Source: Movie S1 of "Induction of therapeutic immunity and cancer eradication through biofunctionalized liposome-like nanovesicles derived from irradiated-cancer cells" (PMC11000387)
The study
The authors treat cultured mouse cancer cells with ethanol as a step in preparing a cell-derived material, which they then test in cancer immunotherapy in mice. They compared several ethanol concentrations on the cells.

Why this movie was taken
It shows the response of individual living cells to one concentration, 30% ethanol. The cells are LLC-RFP, a Lewis lung carcinoma line (mouse) stably transfected with red fluorescent protein. It is a single panel with brightfield (grey) and RFP fluorescence (red) overlaid; red marks the RFP made by the cells. Two red cells are in view in the first frame. The printed clock runs from 00:00 to 09:46, read here as minutes:seconds because the matching figure covers 0–10 min after ethanol addition. No scale bar is visible in the frames supplied. The paper does not say clearly whether these particular cells were irradiated beforehand, and no untreated control is shown in this movie.

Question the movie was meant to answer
What happens, if anything, to the shape of the cells and to their red fluorescence during about 10 min in 30% ethanol, and when?

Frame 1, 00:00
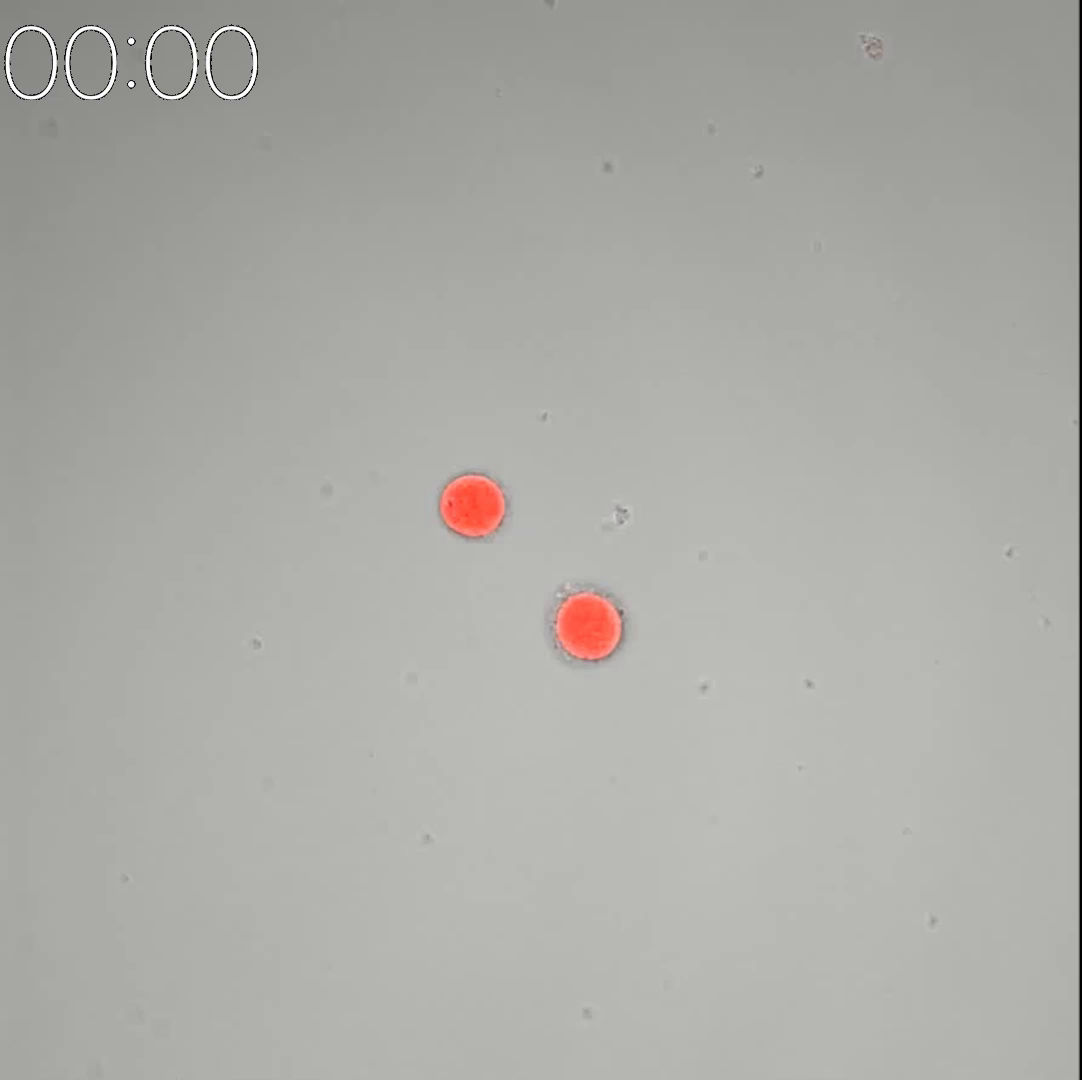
These two Lewis lung carcinoma cells still hold their RFP, so at the start of the clock their plasma membranes are closed to a protein of that size. RFP made from the stable transgene is presumably free in the cytosol. A tagged-free RFP of roughly 25–30 kDa, or several times that if tetrameric, cannot cross an intact bilayer, so its retention reports membrane integrity. Beneath the bilayer, an actomyosin cortex balances osmotic and hydrostatic pressure and sets cell shape. Ethanol at 30% challenges all of these at once: in other systems it enters cells within seconds, disorders lipids, weakens membrane–cortex attachment and, at high enough dose, denatures proteins. The movie asks whether the cells swell, bleb, leak or become fixed in place.

Both cells are round and smooth-edged, as expected of detached carcinoma cells under cortical tension, and RFP fills each one almost to its edge. The nucleus does not stand out, either because RFP enters it or because the signal is near saturation. The upper cell has a few small RFP-poor spots, probably vacuoles or organelles. The lower cell carries a fringe of small RFP-poor granules or protrusions, perhaps early blebs or adherent debris. Without a pre-ethanol frame, I cannot tell whether ethanol caused it.

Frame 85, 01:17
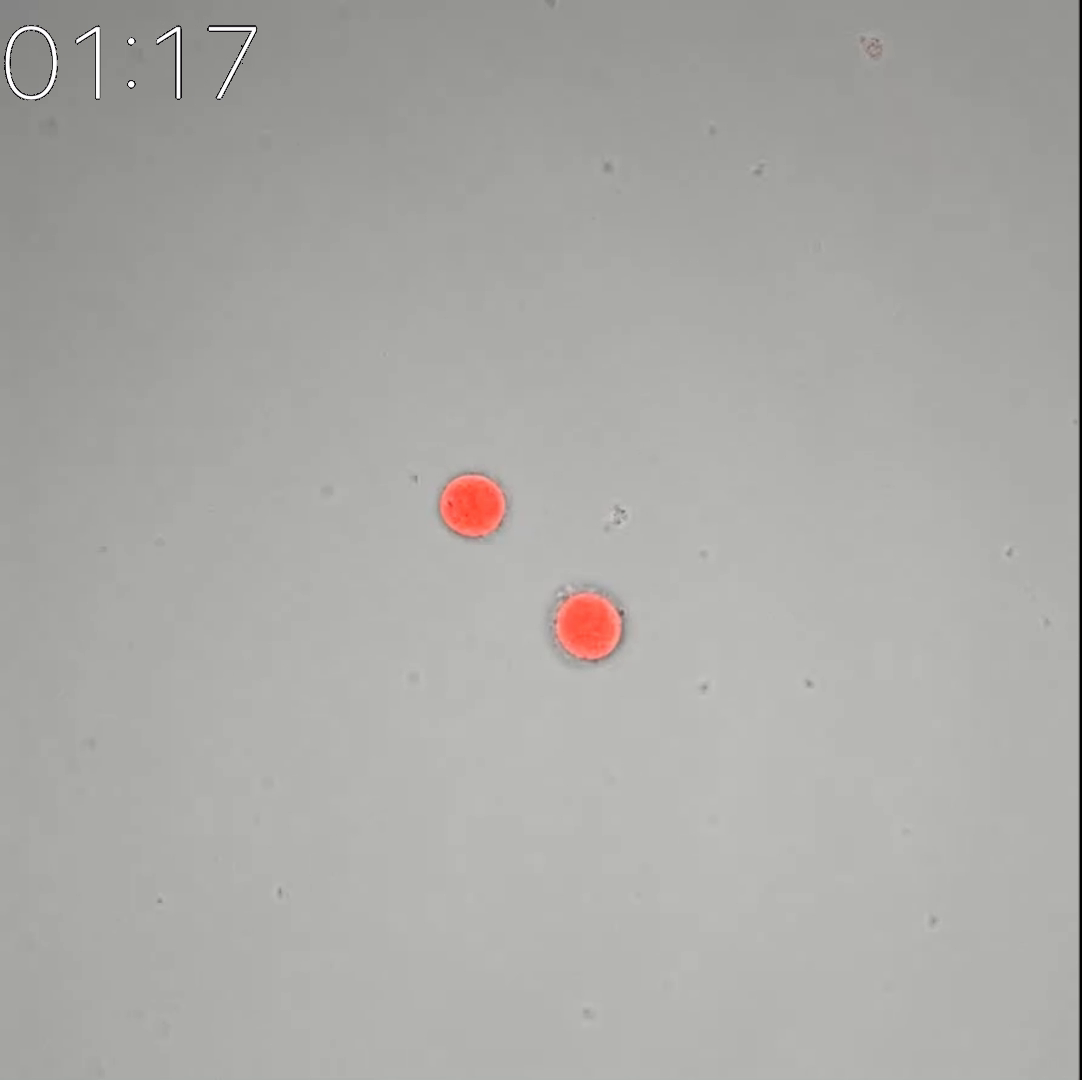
Both carcinoma cells hold their shape and their RFP through the first 77 seconds, so any effect of ethanol on the bilayer has not yet become a leak large enough to see. The lower cell's width is unchanged and the upper cell's rises by no more than 1–2%, so swelling is at most just beginning, and RFP still fills each cell to a sharp edge. That fluorescence also means much of the RFP remains folded, though near-saturated signal could hide a modest loss.

The lower cell's fringe keeps essentially the same arrangement. In other cells, actomyosin-driven blebs typically grow and retract within a minute or two, so this weakens my early-bleb idea and favours adherent debris or static protrusions. The upper cell's RFP-poor spots also stay in place, so the cell is not rotating and its larger inclusions are not moving noticeably. Loose particles drift past while both cells stay put, suggesting that they rest on or adhere to the substrate. Ethanol has probably already entered, but this stillness cannot distinguish a quiet living cell from one beginning to be fixed.

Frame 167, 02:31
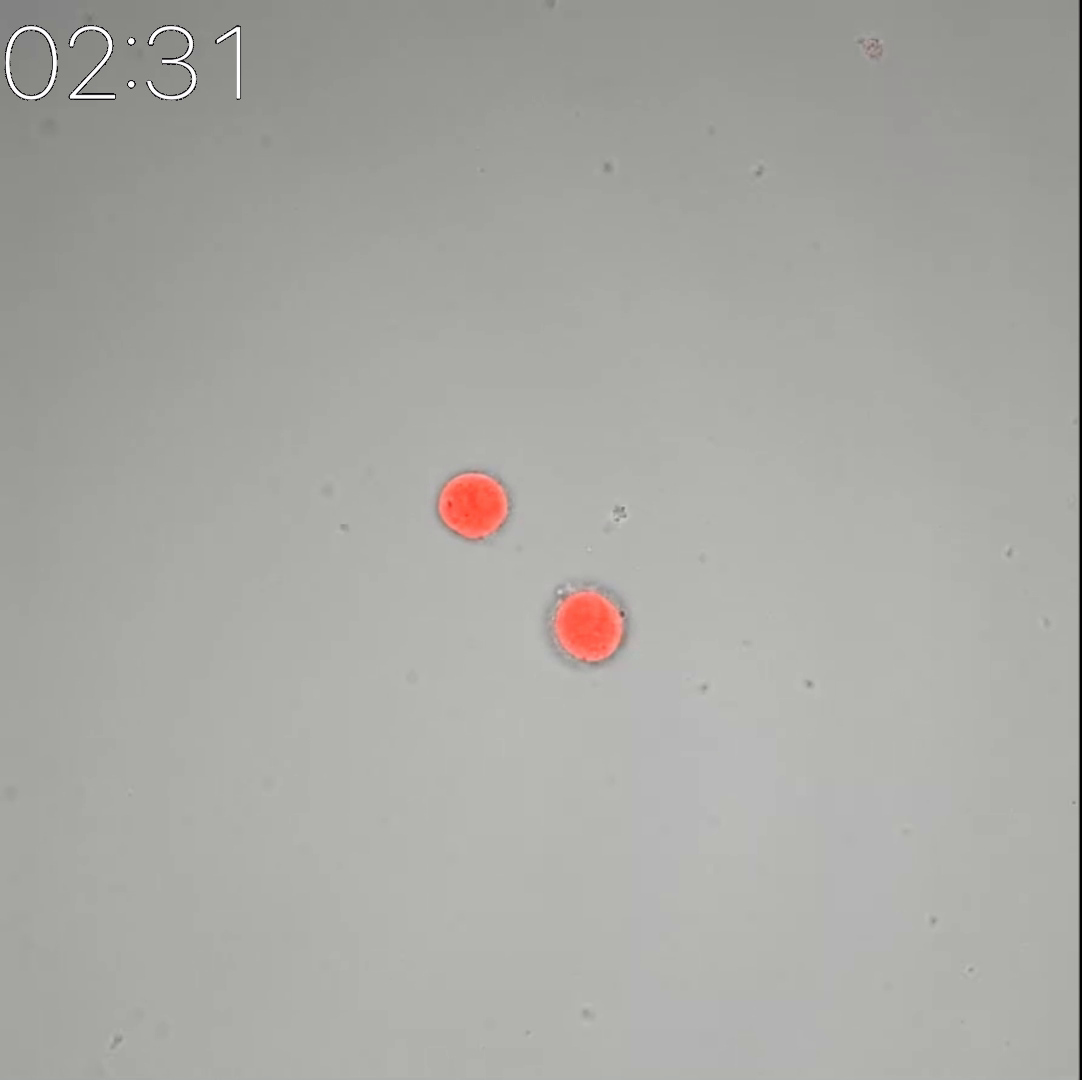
Both carcinoma cells have probably begun to swell slightly. The upper RFP-filled body is about 5% wider than at 01:17 and the lower one 3–4% wider, a gradual change that would mean roughly 16% and 11% more volume if the cells enlarged equally in all directions. Flattening, or a small focus shift, could also widen the outline.

Swelling would fit water entering with ethanol, or ions leaking through a disordered bilayer while trapped proteins draw water in. Fibroblasts in 20% DMSO, another small membrane-active solvent, swelled by 5.6% in diameter, which the authors explained in this second way (PMC3404987). If the ethanol was mixed into the medium, diluted salts would add to this.

The outlines are also becoming less circular: the upper cell has a flattened flank and the lower cell is slightly elongated obliquely. Pure inflation under even tension should keep a cell round, so the cortex may be yielding or stiffening unevenly. No distinct bleb has formed.

RFP still reaches a sharp edge with no visible halo outside, so any early leak probably passes water and ions rather than much protein. The upper cell's inclusions and the lower cell's fringe largely keep their places.

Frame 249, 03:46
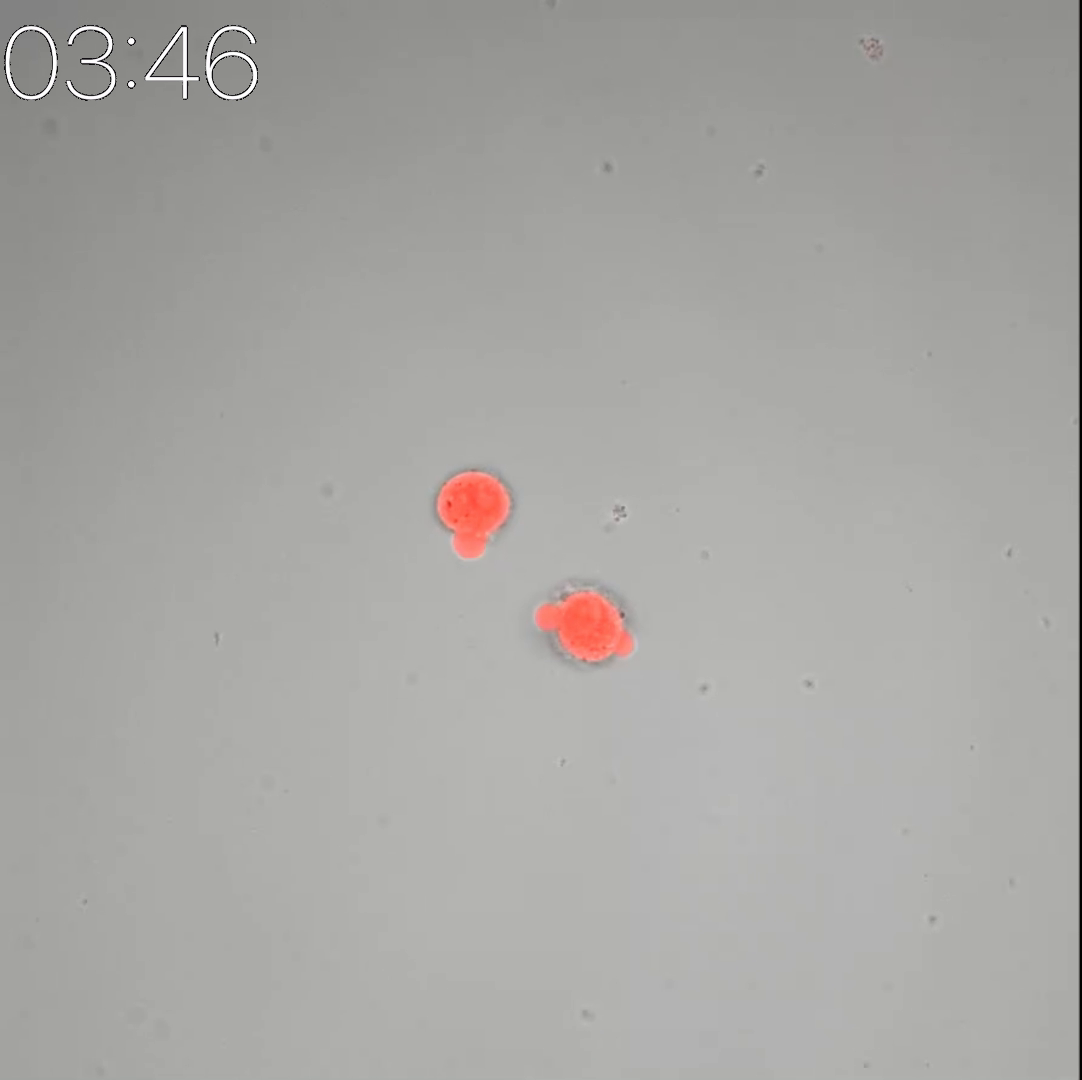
Both carcinoma cells are now blebbing: their membranes have given way at one or two sites, and cytosol is pushing out. The lower cell bulges first, faintly by about 02:46, and by about 03:00 carries two small blebs at nearly opposite sites. The upper cell's single bleb is a small bump by about 03:00 and enlarges fastest from about 03:15 to 03:46, reaching nearly half the body's width beside the flank that had flattened.

Ethanol has probably weakened the cortex or its attachment to the membrane locally, so internal pressure escapes there; in HeLa cells, DMSO and glycerol cause blebs by breaking the cortex and detaching the membrane (PMC4395349). The upper body is still slightly wider, which fits continued swelling; the lower body has stopped widening, perhaps because its blebs take up the volume.

RFP fills every bleb, so protein-rich cytosol flows through each neck and the membrane still holds it. The blebs are smooth and slightly dimmer, probably thinner and free of large organelles, while the bodies look more mottled. None retracts, resembling injury blebs more than actomyosin-driven cycling. This flow argues against complete fixation so far.

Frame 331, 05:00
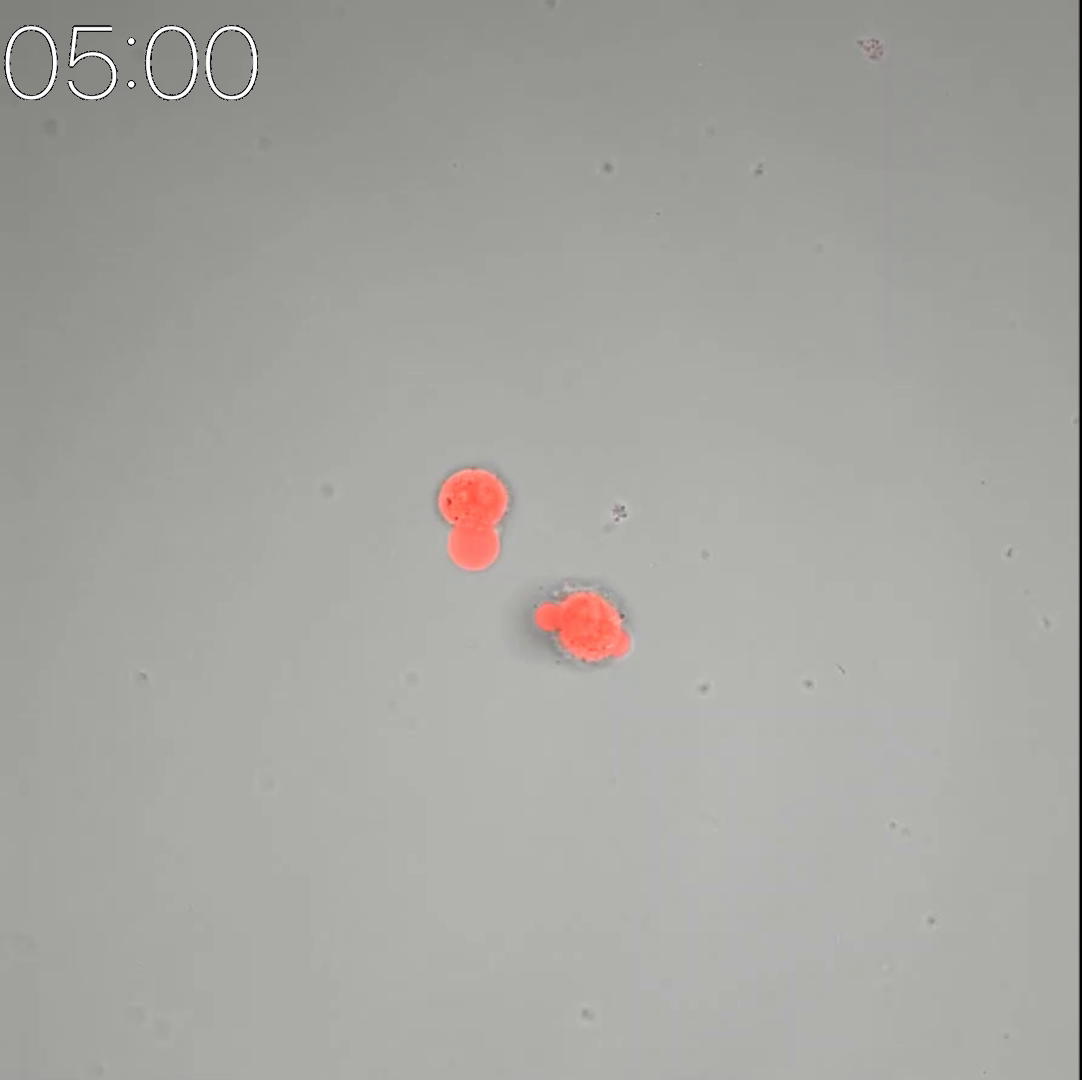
The two carcinoma cells have diverged: the upper cell keeps pushing cytosol into its bleb, while the lower cell's blebs peak and start to shrink. The upper bleb enlarges steadily from nearly half to about three-quarters of the body's width, and the body narrows by about 5%. If both are roughly spherical, the bleb gains more volume than the body loses, so fluid transfer plus continued water entry fits best. RFP fills the bleb evenly while the dark inclusions stay in the body, suggesting that a remaining cortical or cytoskeletal mesh holds organelles back.

The lower cell's larger bleb grows a little more until about 04:30 and then begins to shorten, while the opposite, smaller one shrinks gradually from the start of this interval; the body looks rougher. Its pressure may have been relieved, or a new cortex inside the blebs may be contracting. A diffuse shadow appears beside the larger bleb from about 04:00 and darkens steadily, possibly released material or an out-of-focus, RFP-free bleb. RFP stays bright in both cells with no fluorescent halo, so gross protein leakage is still not evident.

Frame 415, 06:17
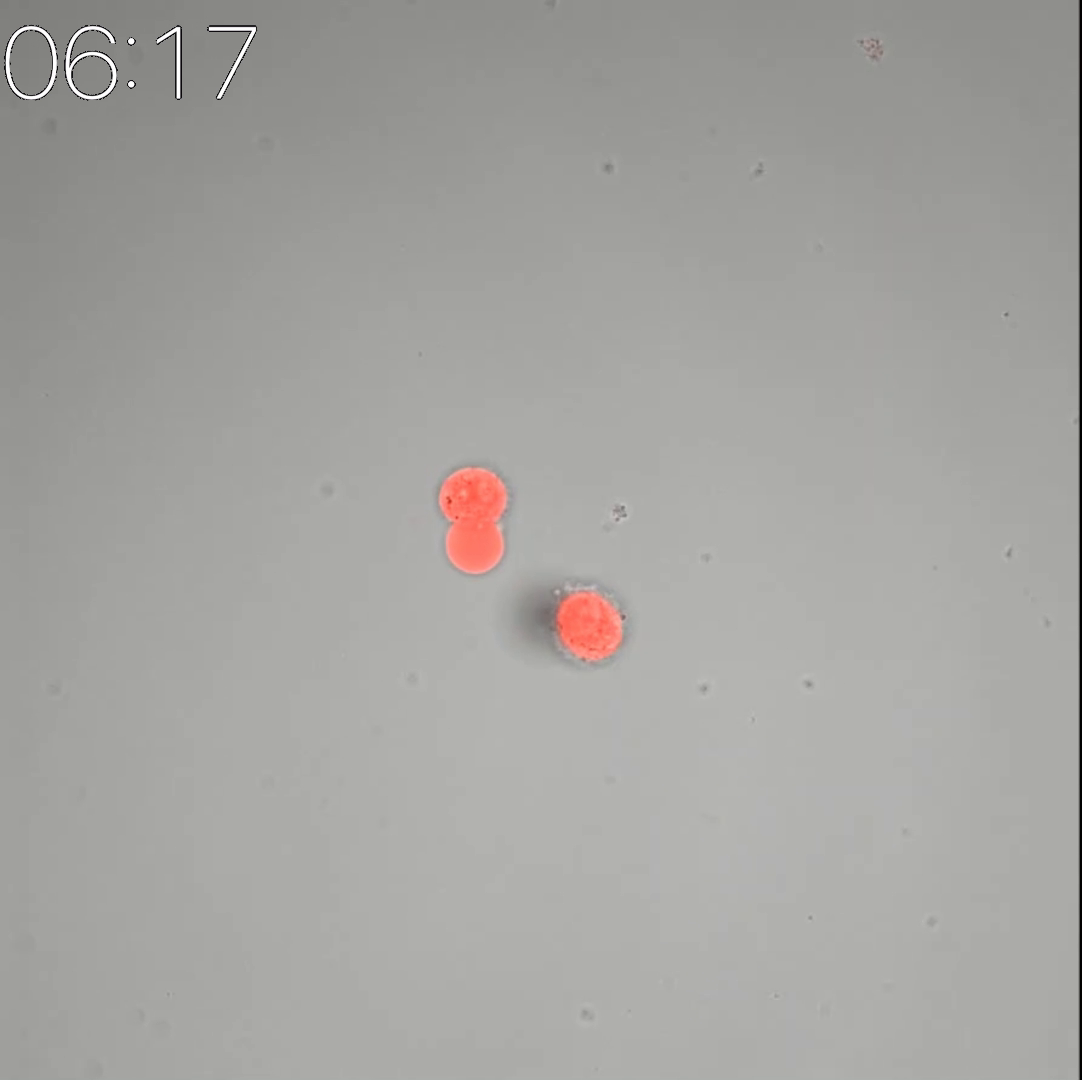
The lower carcinoma cell loses both RFP-filled blebs, most likely drawing their cytosol back into the body. The larger bleb, already shortening at 05:00, is clearly shorter by about 05:16, a nub by 05:31 and gone by 05:46; the opposite one shrinks alongside it and is gone by about 06:00. RFP stays bright in the body without a fluorescent halo, so retraction fits better than bursting. The two blebs held so little volume that the body need not visibly widen.

The two blebs vanishing within about 15 seconds of each other suggests a cell-wide pressure drop, perhaps from leakage of water and small solutes, or renewed cortical contraction. This weakens my idea of non-retracting injury blebs for this cell. The shadow beside the lost larger bleb expands and darkens; it could be released RFP-poor material or an out-of-focus bleb that has lost RFP, so selective leakage remains possible.

The upper cell's bleb reaches about 85% of its body's width, enlarging more slowly while the body barely narrows. That favours continued water entry, with the membrane still retaining RFP.

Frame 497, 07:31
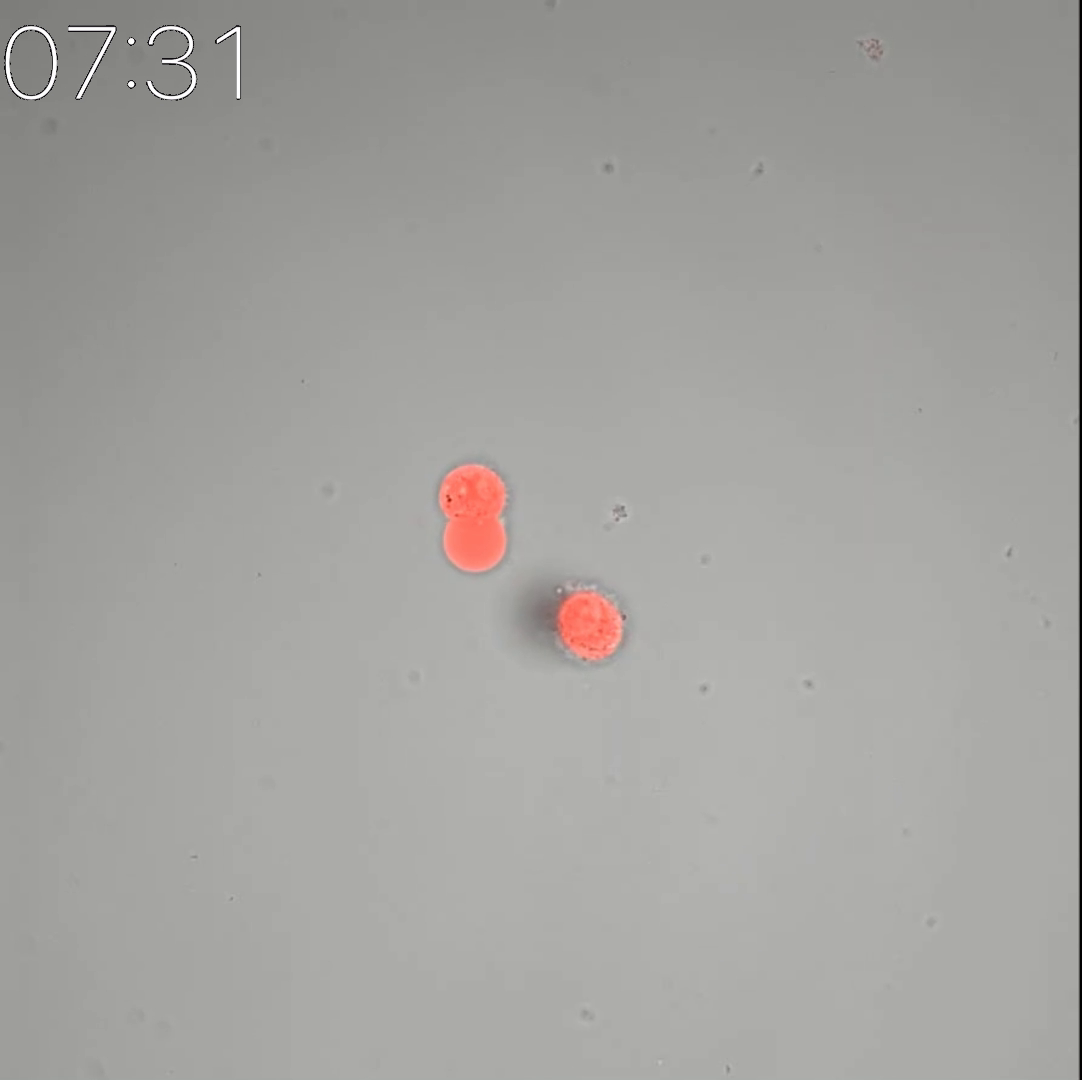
The upper carcinoma cell keeps feeding one bleb, which now nearly matches its body, at about 94% of the body's width. The bleb enlarges gradually while the body becomes slightly shorter and the neck widens by roughly 12%. If both lobes are near-spherical, the bleb gains more than the body loses, so cytosol transfer plus slow net water entry still fits. The widening neck suggests that membrane is still peeling from the cortex, or that the cortical rim is yielding. Dark inclusions stay behind and RFP fills the bleb evenly with no halo, so gross protein leakage is not evident, although near-saturation could hide dilution or modest loss.

The lower cell barely changes shape, grows no new bleb and keeps most of its RFP, consistent with lost pressure or ethanol now setting its cytoplasm. A trace of RFP signal slowly builds just outside the body on the shadowed side and not on the opposite one, too faint to prove a leak. The shadow is darkest by about 06:45 and then thins very slightly without spreading. Freely soluble material should disperse, so this favours a bounded, out-of-focus RFP-poor bleb or a cohesive gel.

